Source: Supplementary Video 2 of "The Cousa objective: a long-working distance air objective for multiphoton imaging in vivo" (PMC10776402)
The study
The authors design and build a microscope objective that works in air, 20 mm from the sample, for two- and three-photon imaging in living animals, and test it in several species and preparations.

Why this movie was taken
It is part of the first test in the living mouse brain. A transgenic mouse (TITL-GCaMP6s × Emx1-Cre × ROSA:LNL:tTA) has neurons expressing the calcium sensor GCaMP6s (shown in grey, brighter when calcium rises). The brain is viewed through a glass window implanted over visual cortex. Activity is recorded as spontaneous, with no stimulus described. It is a single two-photon view of one plane, 250 µm deep, covering 1.7 × 1.7 mm, with laser light at 910 nm and 60 mW at the imaging plane. Recorded at 15.4 frames per s; the printed clock runs from 0 to 16.19 s. Scale bar 400 µm.

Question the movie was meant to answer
What calcium activity, if any, can be seen in neurons across this wide field, and where and when does it occur?

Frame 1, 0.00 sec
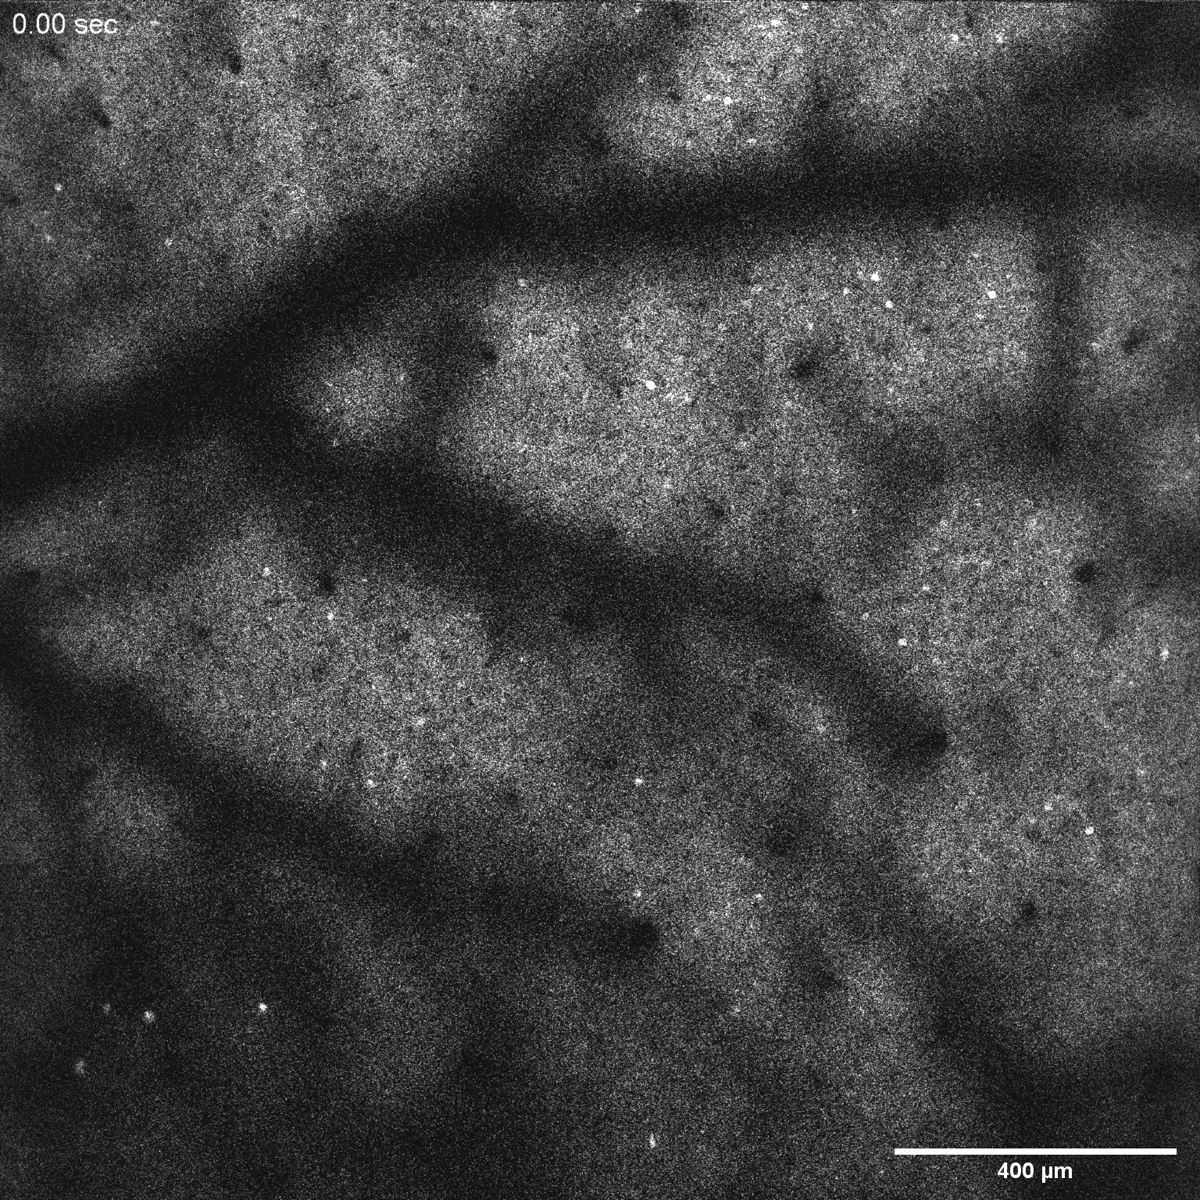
This is a slab of living mouse visual cortex, 250 µm down and so probably in layer 2/3, where excitatory pyramidal neurons exchange signals locally and with other cortical areas. Emx1-Cre restricts GCaMP6s mainly to these excitatory cells. When a neuron fires, voltage-gated channels admit calcium, GCaMP6s binds it and brightens; in other work this sensor rises over roughly a hundred milliseconds or more and decays over about a second, so it reports bursts better than single spikes. With no stimulus described, the recording asks which cells fire spontaneously, and whether they do so singly or together.

At this moment, a few dozen scattered somata, about 10 µm across, stand out above a diffuse glow that comes mostly from neuropil, the mesh of dendrites and axons, together with dim cell bodies. The bright cells are sparse and spread across the field, with no patch lit as a group. They may be caught mid-transient, but one frame cannot separate firing from strong expression or chronically high calcium. Blood vessels interrupt the tissue: the broad branching dark bands are probably shadows of pial vessels absorbing light above this plane, and the small dark spots probably vessels diving through it. Neurons beneath those shadows may be active yet under-reported.

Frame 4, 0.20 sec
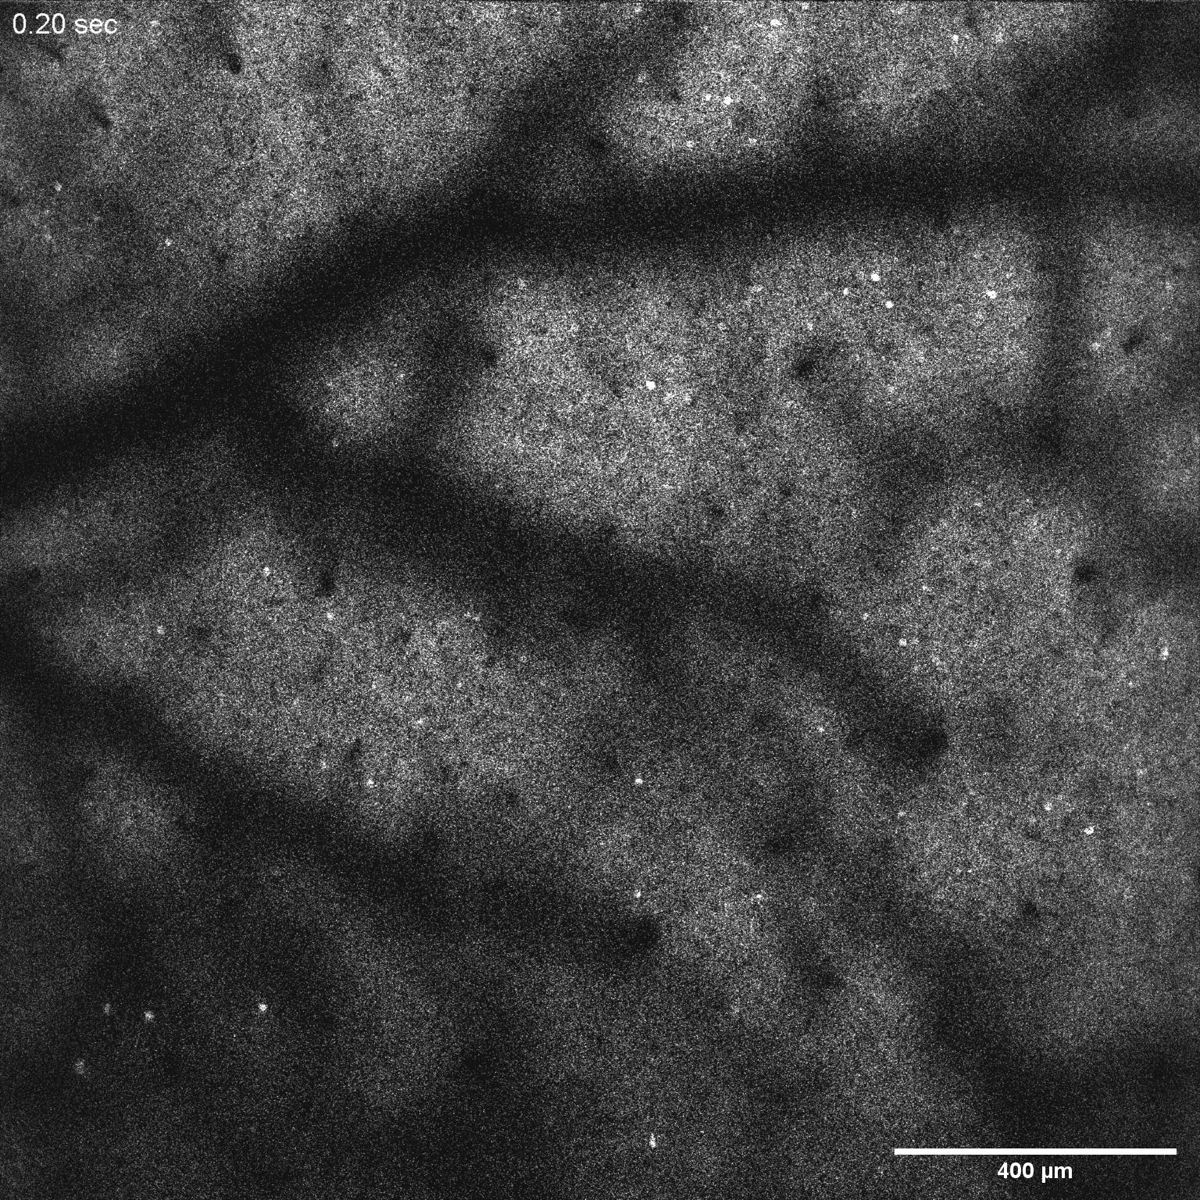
The cortex is already changing in these 0.2 s, in two opposite ways. The diffuse neuropil signal falls in every lit region, by about 4% of its dark-corrected brightness, while a few excitatory neurons start to brighten. Clearest are one soma just beyond the tip of the middle vessel, one at the broad end of the tissue between the middle and lowest vessels, and one beyond the upper vessel's descending branch. All three are faint or near background at 0.00 s and part-way up by 0.20 s, as expected if short bursts let calcium in and GCaMP6s is binding it.

The falling glow could be the tail of a population event that began before the recording, as calcium is cleared from many dendrites and axons. It is so uniform across the field, however, that laser or detector settling at the start could also explain it. The neurons rise against that fall, so their brightening is their own.

Most of the bright somata, including those below the lowest vessel, stay bright, which a slow GCaMP6s decay, ongoing firing or high baseline fluorescence would all allow. Vessel shadows and cells hold their positions. The displayed frames behave as running averages of about 0.3 s, so onset times here are smeared and persistence over a few frames proves little.

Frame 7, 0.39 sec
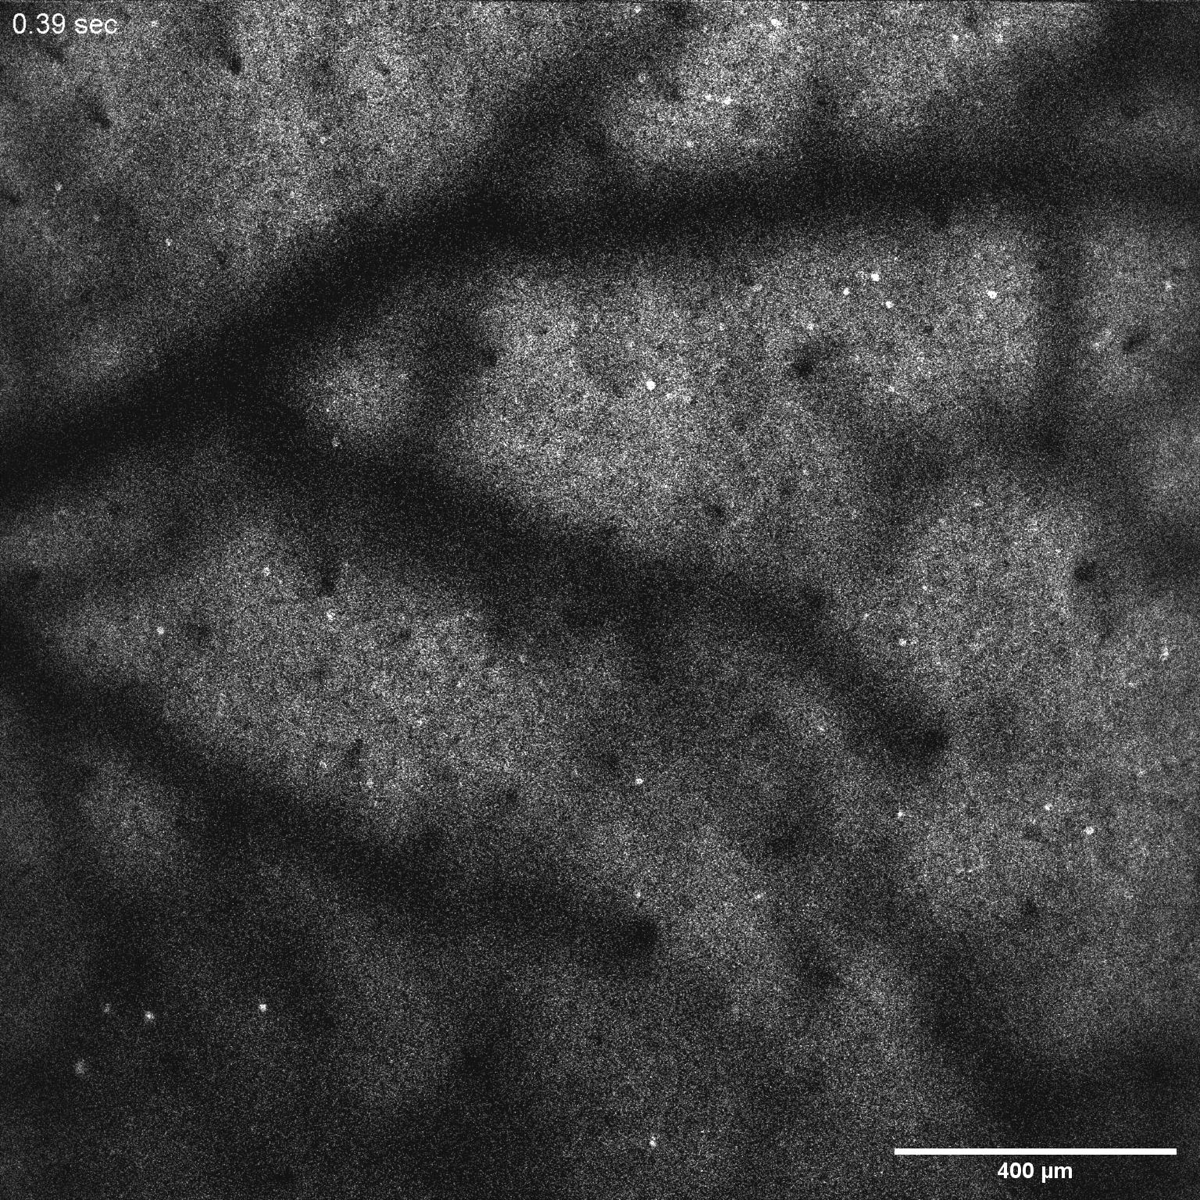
Individual excitatory neurons complete the first clear calcium transients while the tissue around them keeps dimming. The soma just beyond the middle vessel's tip, the one at the broad end of the tissue between the middle and lowest vessels, and the one beyond the descending branch all stand clearly above background by 0.39 s. They reach near-plateau within roughly 0.3 to 0.4 s, and display averaging accounts for much of that time, so the true rises are probably faster and fit short bursts loading GCaMP6s with calcium. The cells lie between about 0.8 and 1.5 mm apart, so a single local circuit is an unlikely common source.

Over the same 0.2 s the neuropil loses about another 4 to 5% in every lit region. A population burst is therefore not starting; either an earlier one is decaying or the illumination is still settling. Most of the brightest somata stay steady throughout, so they do not simply follow the neuropil and may have high baseline fluorescence or sustained firing.

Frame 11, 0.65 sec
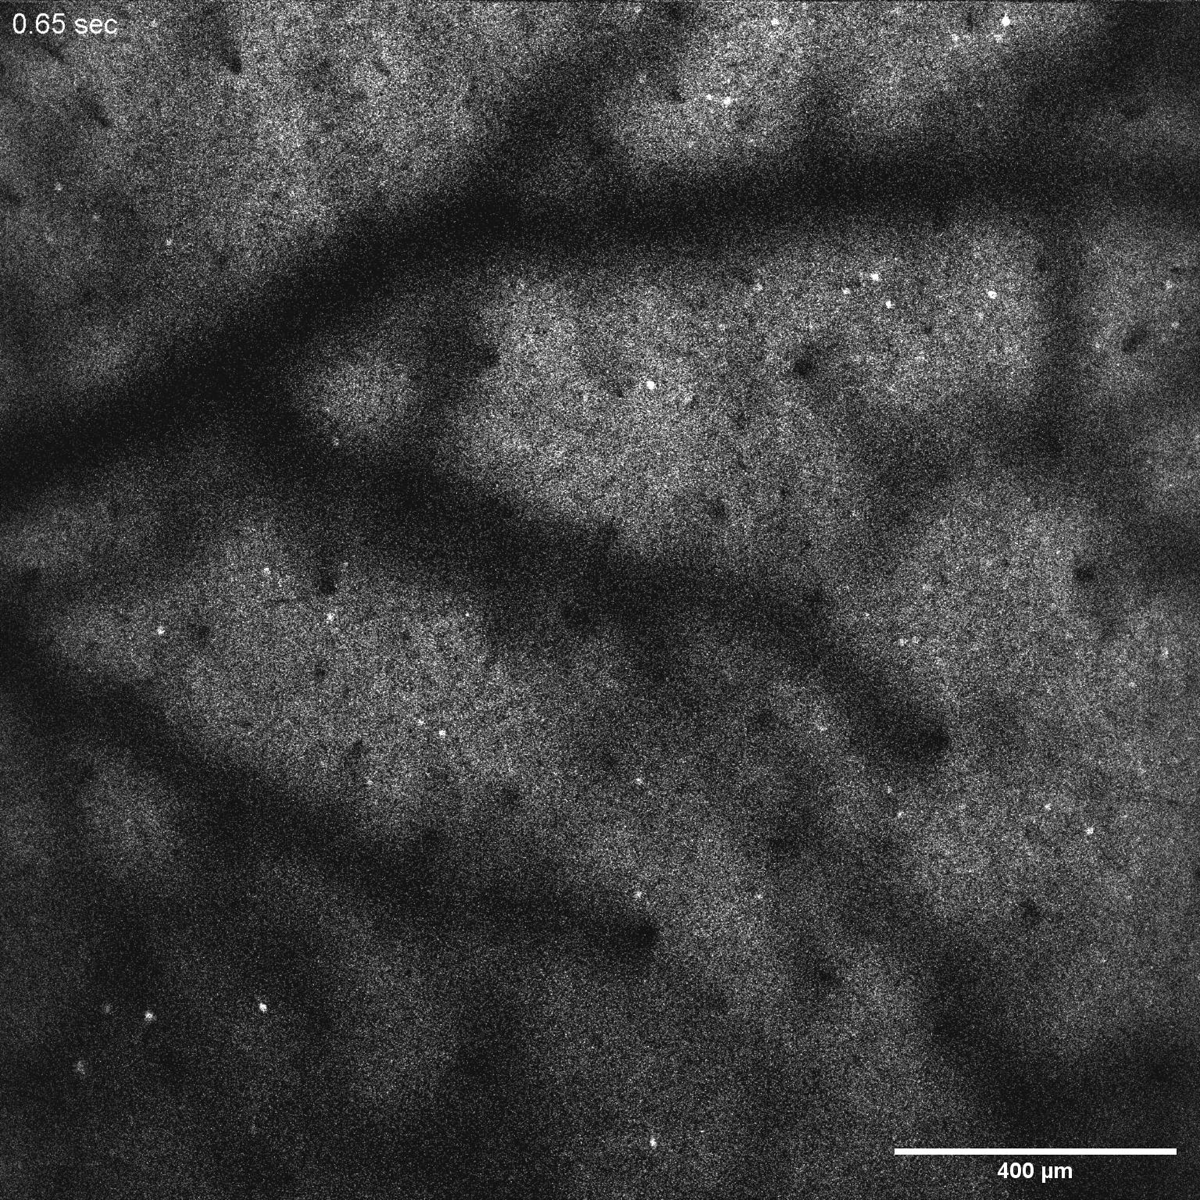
Two more excitatory neurons fire, far apart. One, in the cortex beyond the large upper vessel, and another, in the tissue between the middle and lowest vessels, start to brighten at 0.39 to 0.46 s and stand clearly above background by 0.59 to 0.65 s. A rise this quick, even after display averaging, fits a short burst of spikes, with calcium entering through voltage-gated channels and binding GCaMP6s. A third soma, beyond the descending branch, begins to rise just behind them.

The first two lie about 1.3 mm apart, and the neurons around them do not brighten with them. Their near-coincidence may be chance; two events cannot show shared drive. The three cells that lit up by 0.39 s stay visible, as slow GCaMP6s decay predicts.

The neuropil meanwhile drops toward a floor, now some 12 to 14% below its level at 0.00 s. Spiking in these single cells is therefore not part of a tissue-wide rise, and the visible somatic activity is sparse and cell-specific for now.

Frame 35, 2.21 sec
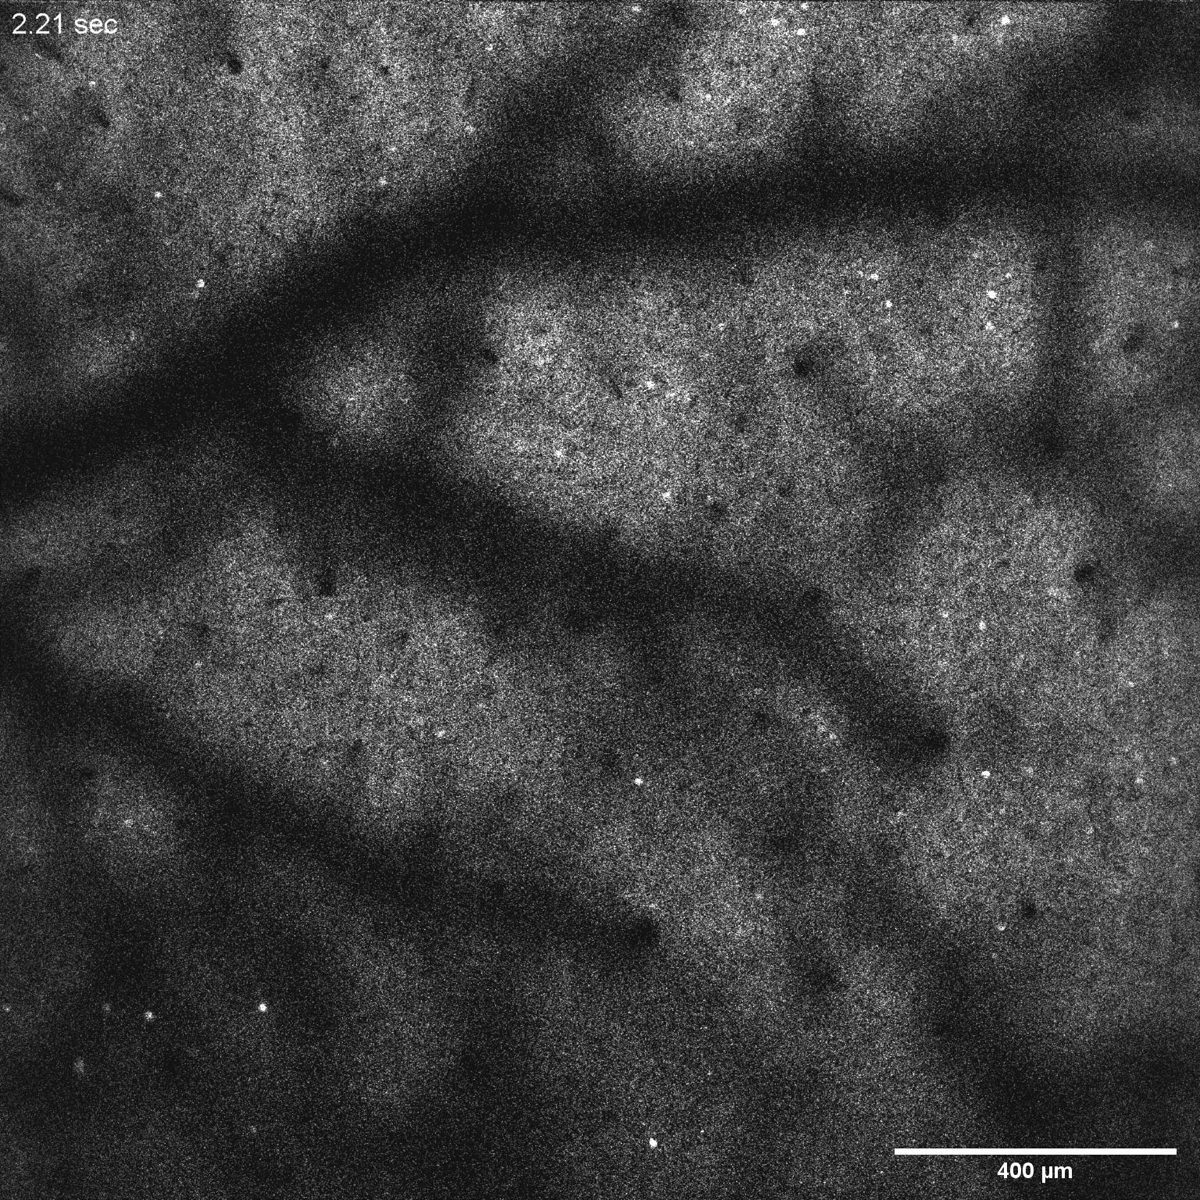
Spontaneous firing passes among different excitatory neurons, and then, in the last 0.2 s, the population itself begins to stir. In the cortex between the upper and middle vessels, two somata roughly 165 µm apart begin to brighten near 1.2 s, are bright by 1.43 s and remain visible at 2.21 s. This rise and slow decline fits a brief burst, followed by calcium clearance and slow release of calcium from GCaMP6s. Their similar onset could reflect shared input, but a single coincidence cannot show it.

Other cells follow their own timing: two in the cluster near the upper vessel brighten by 1.17 s, and one beyond the middle vessel by about 1.7 s. Several cells bright at 0.65 s have faded. The neuropil stays flat until about 2.0 s, so this firing is sparse.

From about 2.1 s the neuropil brightens in most of the field, by some 5% at 2.21 s and least in the far corner beyond the upper vessel. Somata start to appear far more often than before, several of them beyond the middle vessel. Calcium is probably entering dendrites and axons of many neurons together. The brightest somata below the lowest vessel have barely changed over 2.2 s, making high baseline fluorescence or sustained firing likelier than one slow decay.

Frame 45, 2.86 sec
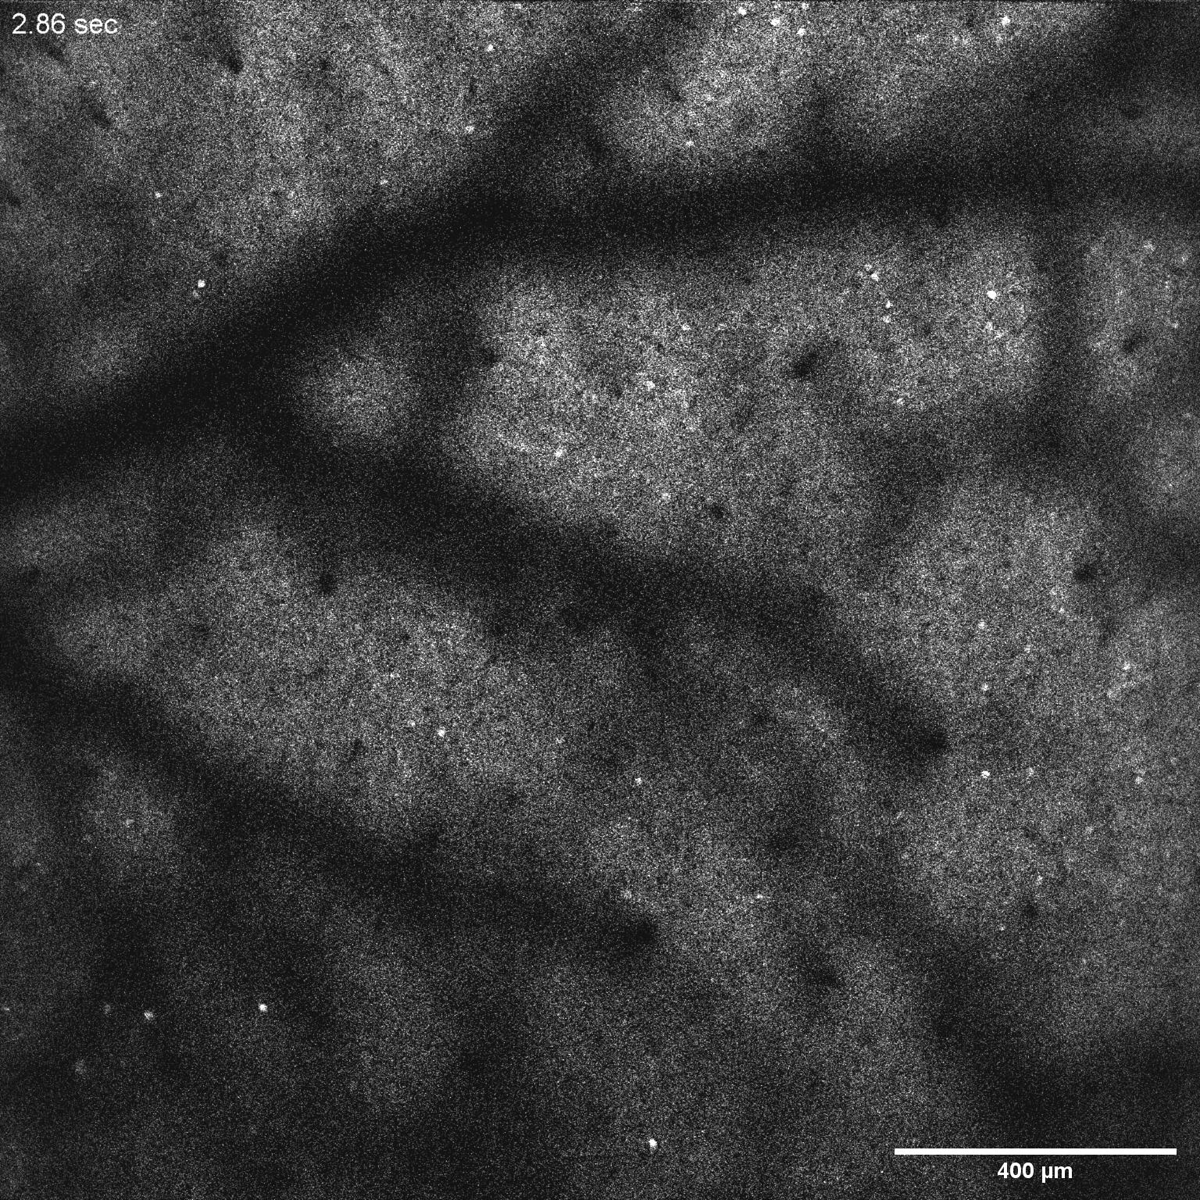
A population calcium surge crests and fades across most of this cortex. The neuropil peaks at about 2.4 s, some 8% above its level at 1.95 s, and is back near that level by 2.86 s. The rise takes about 0.3 s as displayed, much of it averaging, so many dendrites and axons probably took up calcium almost together. It is strongest around and beyond the upper vessel's descending branch and nearly absent in the far corner beyond the upper vessel. A change in laser power would not leave one region out, and cell and vessel structure stays in register, so calcium explains it best. In other recordings from mouse visual cortex, stimulus-independent neuropil signals are coherent over at least 200 µm (PMC5519560).

Somata join the surge without becoming a solid mass. Beyond the middle vessel's end, one soma is bright by 2.34 s and a second, roughly 135 µm away, by 2.54 s; both remain visible at 2.86 s, when the neuropil has already faded. One below the upper vessel brightens by about 2.4 s. Most cells show no transient, so either few spiked enough to be seen or much of the neuropil signal comes from axons and dendrites of cells elsewhere. An isolated cell between the middle and lowest vessels dims gradually, probably as calcium is cleared.

